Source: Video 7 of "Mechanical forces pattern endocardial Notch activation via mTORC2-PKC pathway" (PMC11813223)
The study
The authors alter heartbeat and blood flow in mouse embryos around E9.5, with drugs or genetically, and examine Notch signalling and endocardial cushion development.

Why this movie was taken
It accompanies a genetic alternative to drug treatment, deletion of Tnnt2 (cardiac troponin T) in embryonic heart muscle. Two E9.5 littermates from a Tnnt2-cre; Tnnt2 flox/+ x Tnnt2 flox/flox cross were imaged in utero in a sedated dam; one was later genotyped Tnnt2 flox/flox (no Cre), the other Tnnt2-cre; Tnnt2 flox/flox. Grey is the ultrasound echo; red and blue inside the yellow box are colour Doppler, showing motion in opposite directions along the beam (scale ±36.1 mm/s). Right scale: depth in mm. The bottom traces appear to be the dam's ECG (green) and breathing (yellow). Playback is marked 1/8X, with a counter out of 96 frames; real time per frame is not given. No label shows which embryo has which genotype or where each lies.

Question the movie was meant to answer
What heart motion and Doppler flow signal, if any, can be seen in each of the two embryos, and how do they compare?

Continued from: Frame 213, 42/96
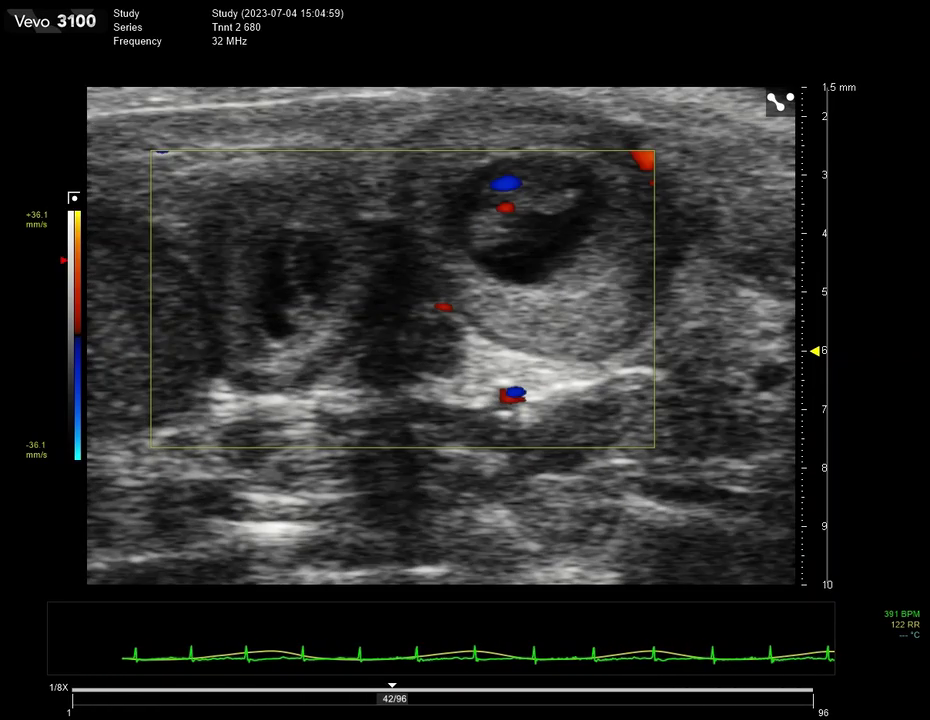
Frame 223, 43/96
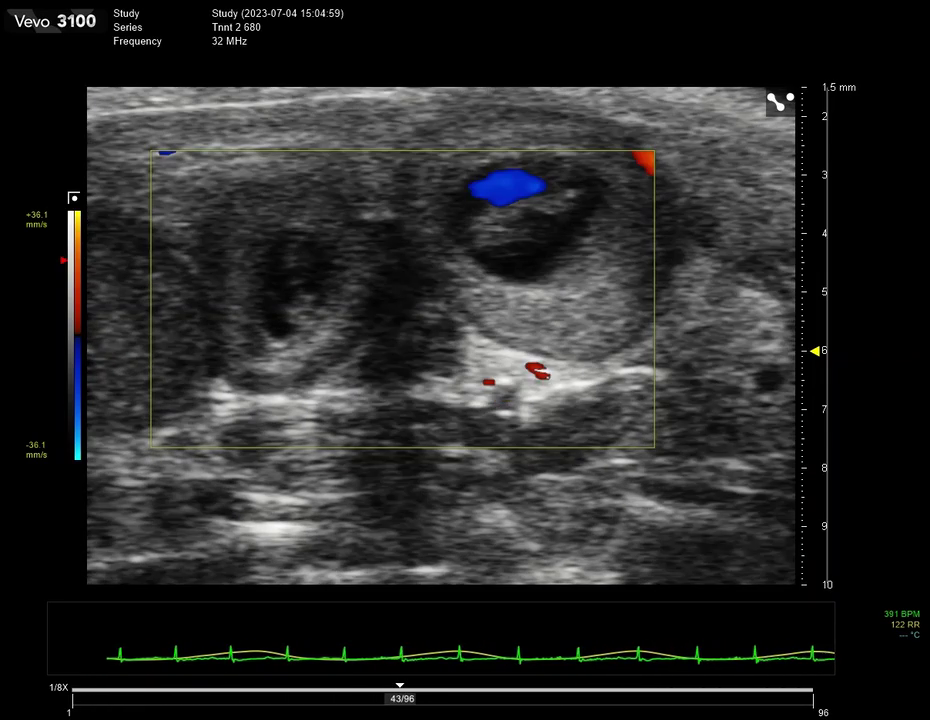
The active embryo's heart has probably entered its second filling phase, repeating the sequence that followed its first contraction. The small shallow spot expands within about 45 ms into a broad, one-direction domain at the embryo's shallow margin, about five times its area and without wrapped velocities, while the last central spot of opposite direction vanishes. Blood returning to the relaxed heart, perhaps helped by atrial contraction, would explain this; wall recoil could too, and Doppler alone does not separate them.

The same expansion came about 300 ms after onset in both beats, so it appears tied to the embryo's own cycle. The maternal breath is now just past its crest, whereas in the first cycle it was still rising, so breathing is a weak explanation.

The deep maternal signals shrink and move to nearby sites as the R wave passes, perhaps partly through tissue shift. The neighbouring conceptus finishes sliding back as the breath passes its crest, and shows no matching filling signal.

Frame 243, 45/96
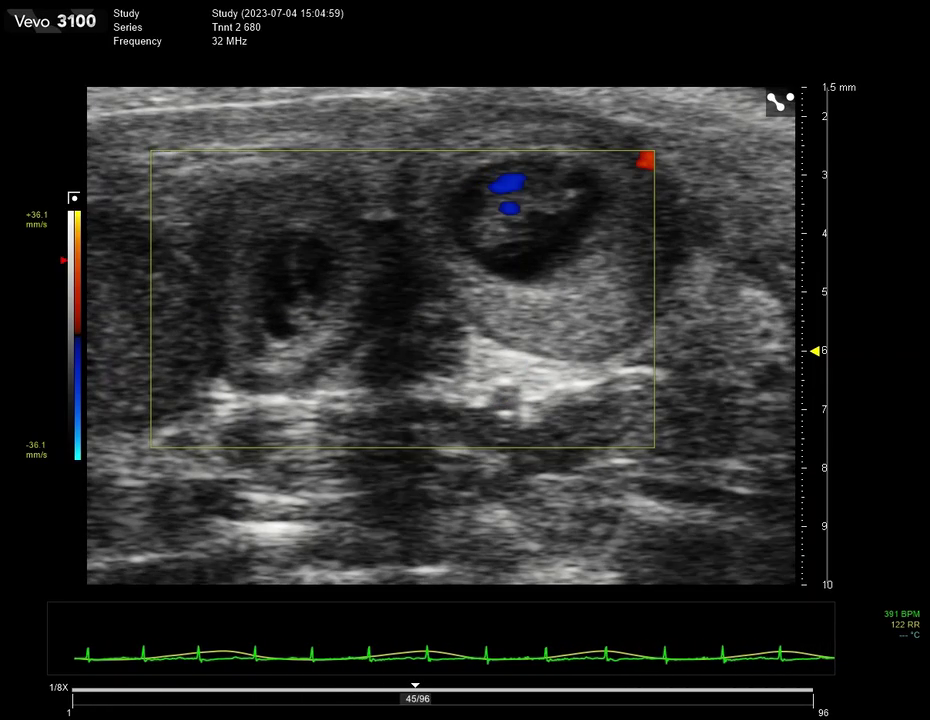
The active embryo's second filling phase is probably easing, with its first rush fading as blood still moves deeper in. The broad domain at the shallow margin shrinks in steps to a small patch, while a second spot appears and grows slightly just deeper, in the same direction. Blood passing from an inflow region into the next part of the heart could produce this, as could later-moving wall; the plane does not identify the structures.

The maternal ECG advances just over half a beat, roughly 85 ms. The first cycle reached a similar same-direction pair about 400 ms after onset, close to the present timing. That pair proved to be a lull before regrowth, so filling may not be over. The direction holds while the maternal breath falls, again arguing against simple tissue displacement.

The deep signals are absent late in the maternal beat, as expected for pulsatile maternal vessels. The neighbouring embryo still shows no Doppler signal or evident beat.

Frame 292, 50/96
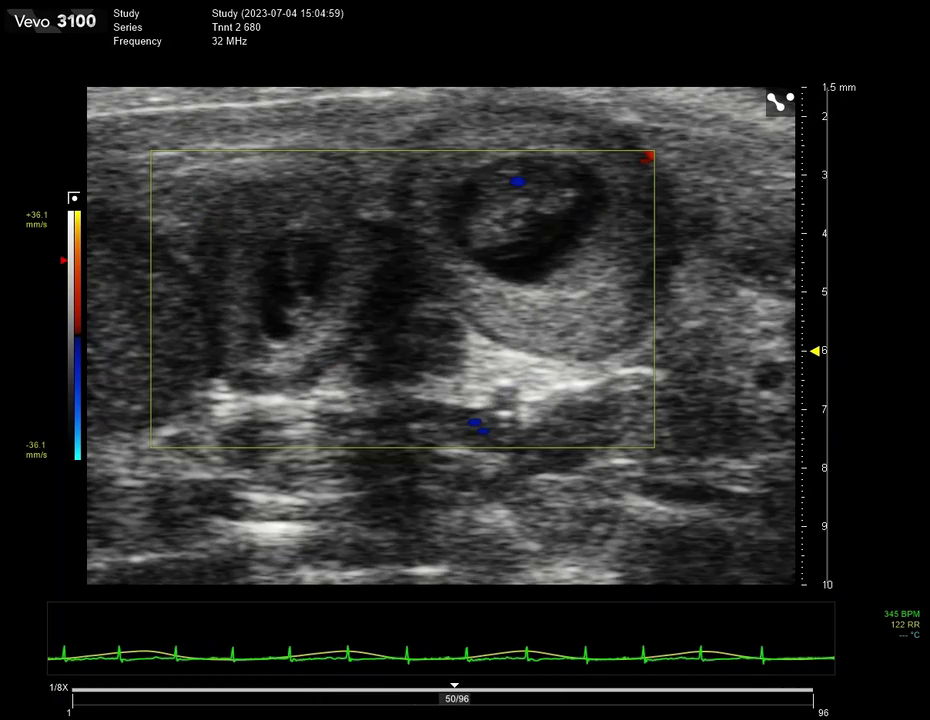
The active embryo's heart has probably completed a second, late stage of filling, as the last note suspected. The shallow signal dwindles to one patch and the deeper spot disappears. Motion then regrows in the same direction about 460 ms after contraction began, and vanishes by about 540 ms. Filling thus has two surges in both cycles: one just after relaxation and another before the next contraction. The later surge is probably atrial contraction topping up the ventricle, a two-part inflow measured by Doppler in mouse hearts at E12.5 (PMC3951091), though wall motion remains possible here. It peaks with the dam's breathing trace flat, whereas the first cycle's overlapped a breath, so breathing is an unlikely cause.

By now nearly 600 ms have passed and a third beat is due, but only a small same-direction spot has appeared, not yet the opposing pair that opened the second beat. The deep pair flares with a maternal R wave and soon fades; weaker, deeper spots later precede any visible new R wave, so their source is less certain. Only flickering specks appear around the neighbouring embryo, with no filling or beat inside its cavity.

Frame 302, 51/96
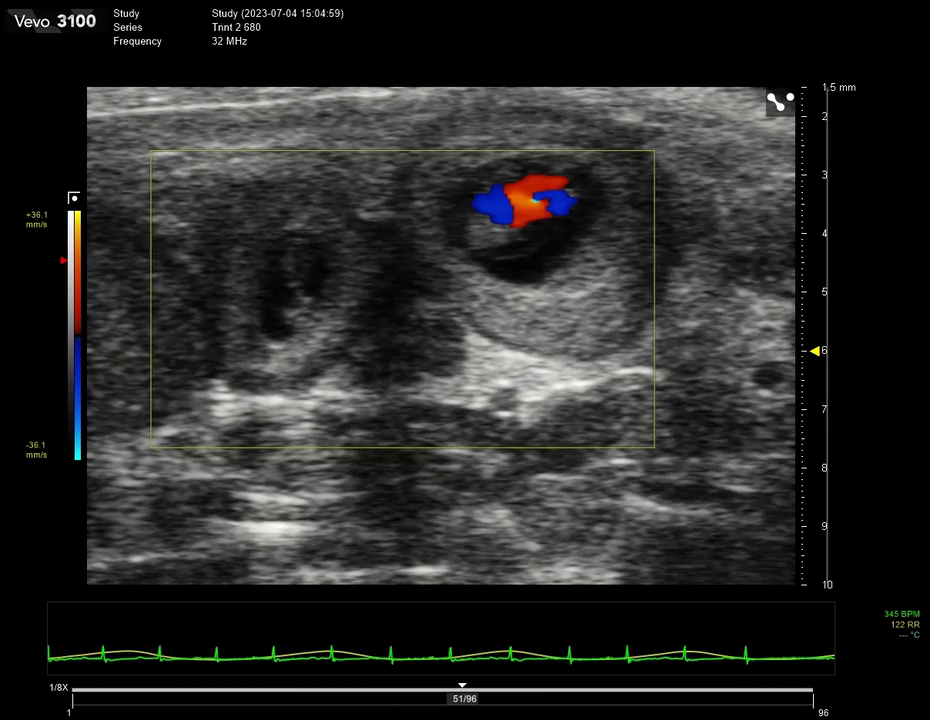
The active embryo's heart has started its third beat, so its rhythm no longer rests on one measured interval. Within about 45 ms by the maternal trace, the lone shallow spot gives way to a fast central domain flanked by opposite-direction domains, with a small wrapped spot at its centre. The signal has not yet reached the embryo's deeper end, so this is a stage between the opposing pair that opened the first two beats and their full spread. The onset therefore fell between samples, 14 to 15 counter steps after the second beat began, or about 600 ms. That gives roughly 100 beats per minute, close to the mean of 109 measured in cultured E9.5 embryos (PMC3229565), so the pace need not be abnormal.

The deep and box-edge signals vanish as the embryo's appears, and the maternal ECG shows no new R wave for about 1.5 usual intervals. A breath is only beginning, whereas the second beat followed one, so neither maternal rhythm explains this pacing.

The neighbouring embryo again shows no signal during its littermate's contraction. Embryos lacking troponin T have looped but noncontractile hearts at E9.5 (PMC2441440), which would fit, though this embryo's genotype remains inferred.

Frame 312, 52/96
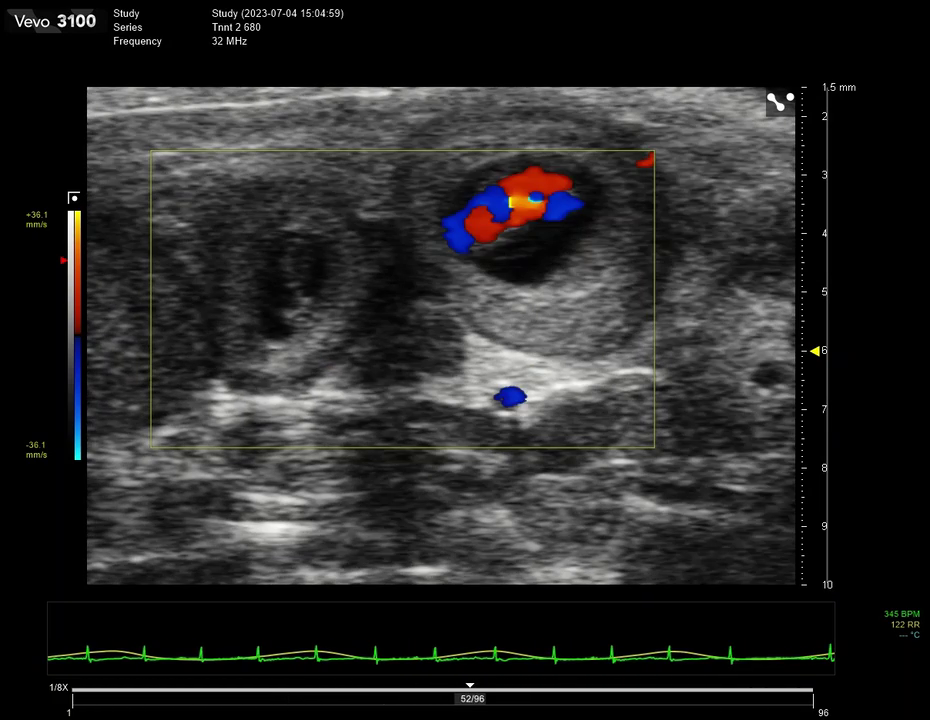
The active embryo's heart is probably reaching peak ejection in its third beat. Within about 40 ms by the maternal ECG, the centre speeds up and its wrapped spot grows. Motion also extends to the embryo's deeper end, where a new opposite-direction pair appears. Blood driven farther along the looped heart or its outflow would explain this spread, though contracting wall may add to it.

This is the stage the first two beats reached at steps 22 and 37, so full contractions are evenly spaced at 15 steps, about 620 ms, or still roughly 100 beats per minute.

The dam's next R wave arrives late, about 1.7 usual intervals after the last, and a deep signal returns with it, favouring a maternal vessel there. The embryo contracted during that maternal pause, so its beat is not passively driven by the dam's pulse. The rising breath may contribute to the box-edge patch. The neighbouring embryo still shows no Doppler signal or evident beat.

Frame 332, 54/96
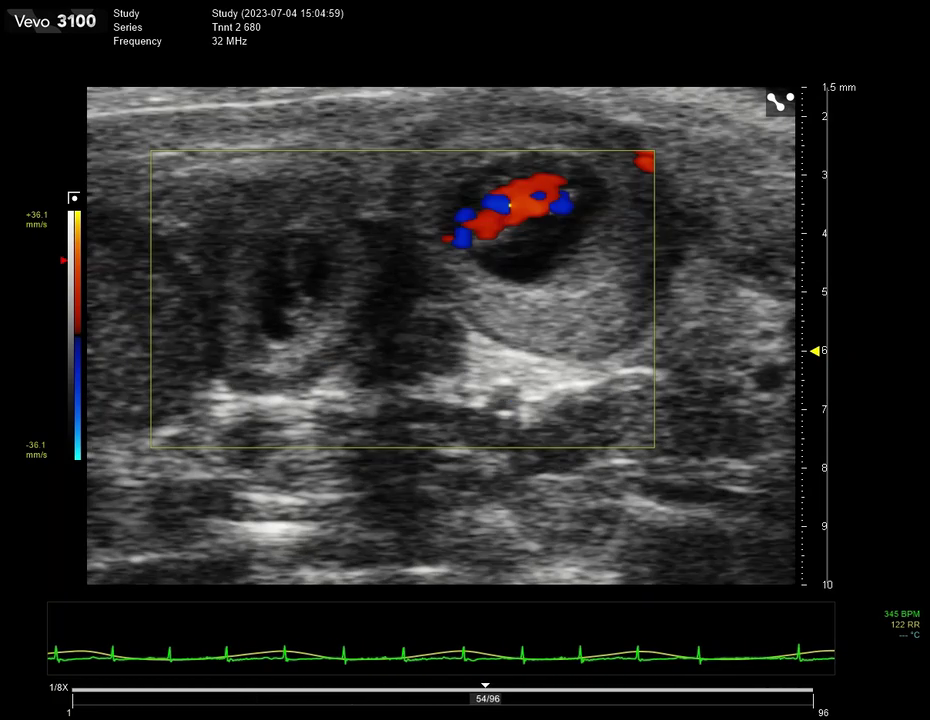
The active embryo's heart has probably passed peak ejection in its third beat, losing speed first and extent second, as in the earlier beats. The centre slows and its wrapped spot dwindles while the surrounding domains stay broad. The opposite-direction flanks then shrink and break up, leaving a continuous one-direction band from the centre toward the embryo's deeper end. Blood still moving along the main channel of the looped heart would explain this, though contracting wall may contribute. The maternal ECG advances just over half a beat, roughly 80 ms, placing this decline about 125–165 ms after onset, close to the second beat's timing.

The deep signals change sites and disappear between maternal R waves, again favouring pulsatile maternal vessels. The box-edge patch enlarges and persists as the embryo's signal falls, so it has another source, perhaps breathing-related tissue motion. The neighbouring embryo remains without flow signal or evident beat throughout; a brief speck at the box margin above it lies outside its cavity.

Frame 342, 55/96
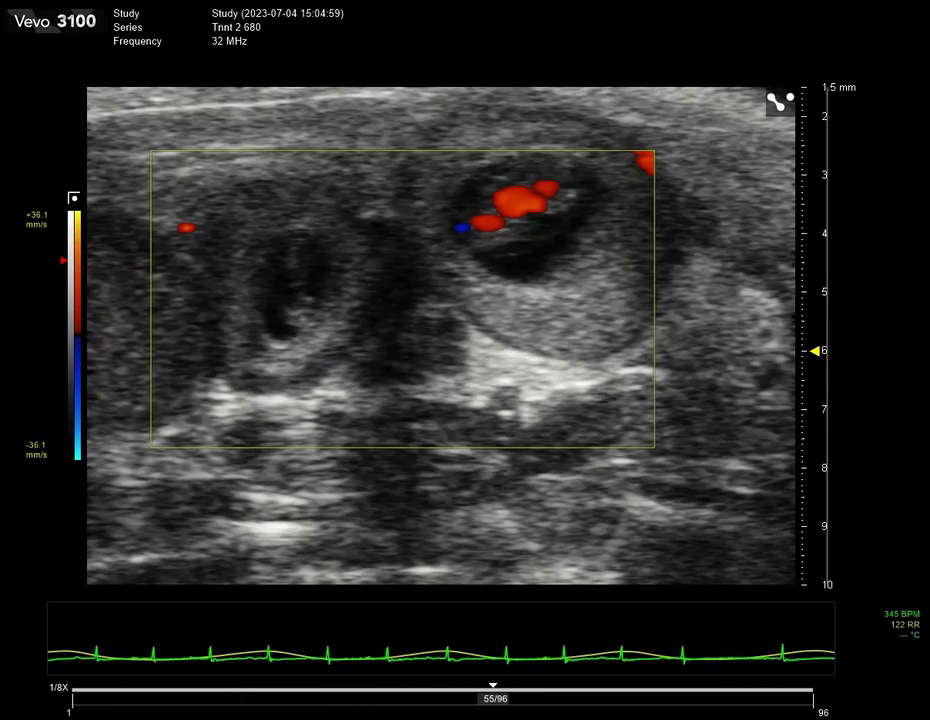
The active embryo's heart is probably in the last part of its third contraction, with too little force left to keep the whole path moving fast enough to register. Within about 45 ms by the maternal ECG, the continuous band breaks into three same-direction patches. The opposite-direction flanks vanish except for one small spot at the deeper end, and the last wrapped speck goes. The middle patch stays largest and fastest, as expected if blood in the main channel slows last, though contracting wall may contribute.

The first two beats reached a similar collapse at steps 25 and 40, so the decline as well as the onset repeats every 15 steps. It now falls about 165–210 ms after this beat began.

The box-edge patch persists just past the crest of a maternal breath, still suggesting tissue motion. A new speck beside the neighbouring embryo lies outside its cavity, which shows no flow or evident beat.

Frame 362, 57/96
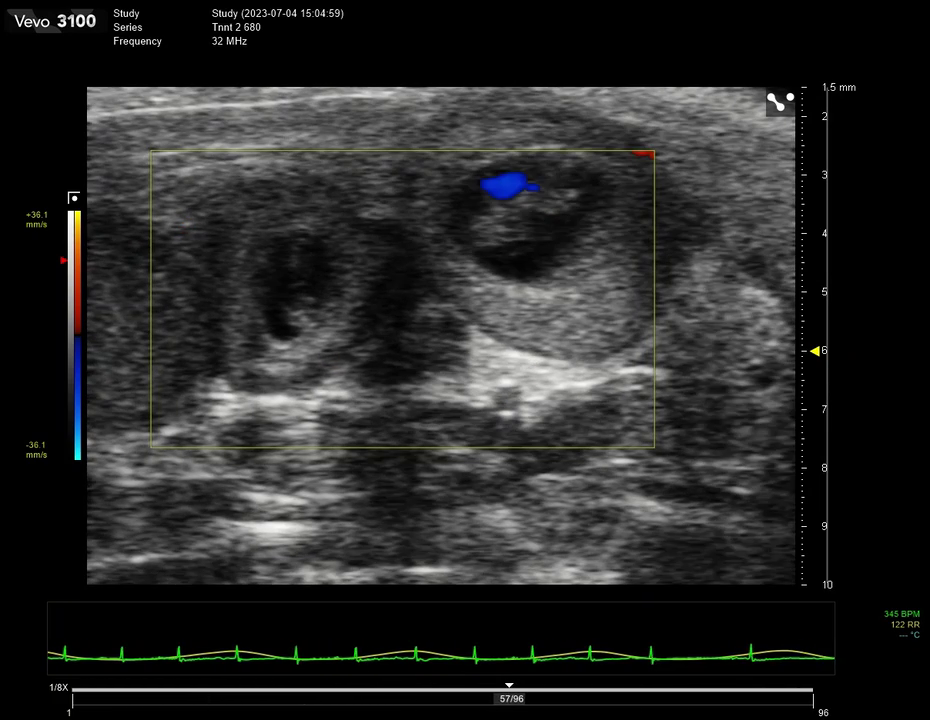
The active embryo's heart has probably ended its third contraction and begun filling, switching phases within one counter step. The same-direction patches first dwindle to a central spot and another at the shallow margin, while the opposite-direction speck at the deeper end vanishes. Both spots then give way to one opposite-direction domain, without wrapped velocities. It covers the site of the shallow spot, so motion there has truly reversed; blood re-entering the relaxing heart or recoiling wall could do this.

The maternal ECG advances just over half a beat, roughly 80 ms, placing the switch about 245–290 ms after onset, close to the first two cycles. It came as a maternal breath began, then near a crest, and now as one falls, so breathing is unlikely to drive it. The dam shows no new R wave for about 1.4 usual intervals, further supporting independent pacing.

The box-edge patch shrinks as the breath falls, consistent with tissue motion. The neighbouring embryo shows no matching reversal or flow.

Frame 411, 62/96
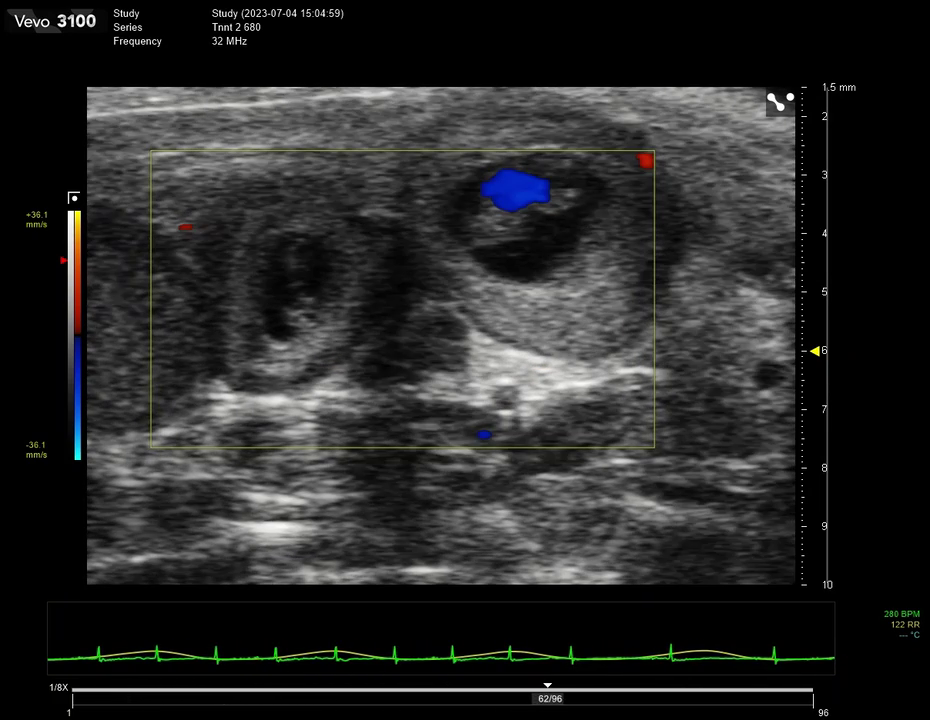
The active embryo's heart has probably gone through early filling and started the second filling surge that precedes contraction, so this two-step filling now appears in all three cycles. The shallow domain first broadens, then extends deeper and splits into two same-direction patches, and dwindles to one spot. Within one counter step (about 40 ms) it regrows in the same direction, larger than before and without wrapped velocities. That regrowth falls about 460–500 ms after contraction began, matching the first two cycles to within one step, and is probably atrial contraction topping up the ventricle, though wall motion remains possible.

The maternal breath has ended, and the dam's R waves are now about 1.75 usual intervals apart, yet the embryo keeps its schedule. The deep pair flares only as the maternal R wave arrives, again favouring maternal vessels. The box-edge patch regrows with the breathing trace flat, so the earlier breathing explanation now looks weaker.

The neighbouring cavity shows no surge or beat; only a reversing speck appears outside it.

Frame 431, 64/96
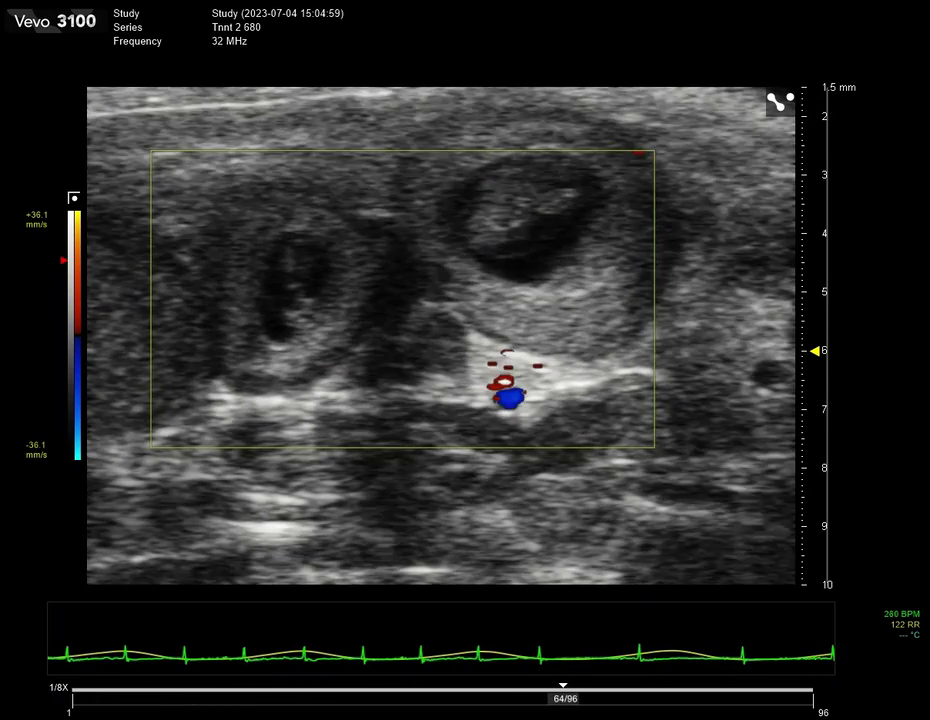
The active embryo's heart has probably finished its late filling surge and entered the brief quiet before its next contraction. The broad shallow domain shrinks to one same-direction spot within about one counter step and is gone by the next, without reversing or breaking into alternating domains. The maternal ECG advances just over half a beat, roughly 80 ms, so motion falls below detection about 540–580 ms after contraction began. The first two cycles also fell silent shortly before the next beat, as expected if probable atrial contraction ends and the ventricle waits briefly for its own activation. On that schedule, a fourth beat is due within two or three steps.

The deep signals flare in both directions as a late maternal R wave arrives, while the embryo is silent, again favouring maternal vessels. The box-edge patch nearly vanishes as a new breath begins, so it does not track breathing consistently. The speck outside the neighbouring cavity disappears; inside, there is still no flow or evident beat.

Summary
At E9.5, troponin T lets calcium trigger contraction of the heart tube, which moves blood past the endocardium. One embryo, in the shallower cavity, repeats a cycle that fits this pump. Full contractions appear at steps 22, 37 and 52, about 620 ms apart by the maternal ECG, or roughly 100 beats per minute. Each spreads into alternating-direction domains with wrapped velocities, then loses speed first and extent second over about 250 ms. Motion next appears in the opposite direction at the shallow margin (27–28, 42–43, 57), dwindles, regrows about 460–500 ms after contraction began (32–33, 47, 62) and falls silent before the next beat. This is probably early filling followed by atrial filling, though moving wall may contribute. A fourth beat is due when my frames end at 64. The dam's R waves meanwhile spread apart (displayed rate 401 to 260 BPM) without resetting the embryo, so its pacing is its own. A pair of signals deep to the cavity instead flares with the dam's R waves, as maternal vessels should. The neighbouring embryo shows no beat throughout.

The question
The shallower embryo shows rhythmic Doppler motion, clearest at 22, 37 and 52, with opposite-direction motion between beats (28, 43, 57) and silence at 20, 34–35, 49 and 64. Its littermate shows no sustained or rhythmic flow through three of those cycles. One faint speck appears inside its cavity at 35–36 and never returns; other specks lie outside it. Its grey outline slides sideways by roughly 70 µm with the dam's breaths and shows no clear component at the littermate's beat period. That is weak evidence about its wall, because the Doppler overlay hides the beating heart that would show whether such motion can be seen. The movie answers the comparison clearly for visible signal, but only partly for mechanism. The quiet embryo is probably Tnnt2-cre; Tnnt2 flox/flox, as embryos lacking troponin T have looped but noncontractile hearts at E9.5 (PMC2441440), but no label confirms this. Its heart is not identified in the plane, and slow or perpendicular flow, or a heart outside the plane, could go undetected.

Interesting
First, motion reverses at the same shallow site between contraction and filling, within one step in two cycles (41 to 42, 56 to 57). The endocardium might experience to-and-fro flow before valves form: in cultured E9.25 mouse hearts, flow runs backward as the right ventricular lumen begins to open, then forward (PMC7403774). Here the wall may instead simply move out and back. The reversal is clear, its source uncertain. Pulsed-wave Doppler with simultaneous wall tracking, or optical coherence tomography, could separate them.

Second, filling has two surges in all three cycles. Early atrial pumping could account for the later one; at E12.5 the atrial wave is much the faster of two inflow waves (PMC3951091). Here the two surges cover similar areas, with neither consistently larger. I am confident of the timing, less of the cause. Imaging atrial wall motion or calcium alongside ventricular inflow would test it.

Third, the embryo holds its pace as the dam's beats become irregular and slower, so its pacemaker is probably buffered over these seconds. About 100 beats per minute is not clearly slow: cultured E9.5 embryos average 109 (PMC3229565), and the normal embryo in the study's Video 5 goes at least 0.7 s without repeating its strong pulse. Sedation or cooling may still matter. I am confident of the independent timing, not of the explanation. Varying sedation and temperature, with longer recordings of both hearts, would test it.

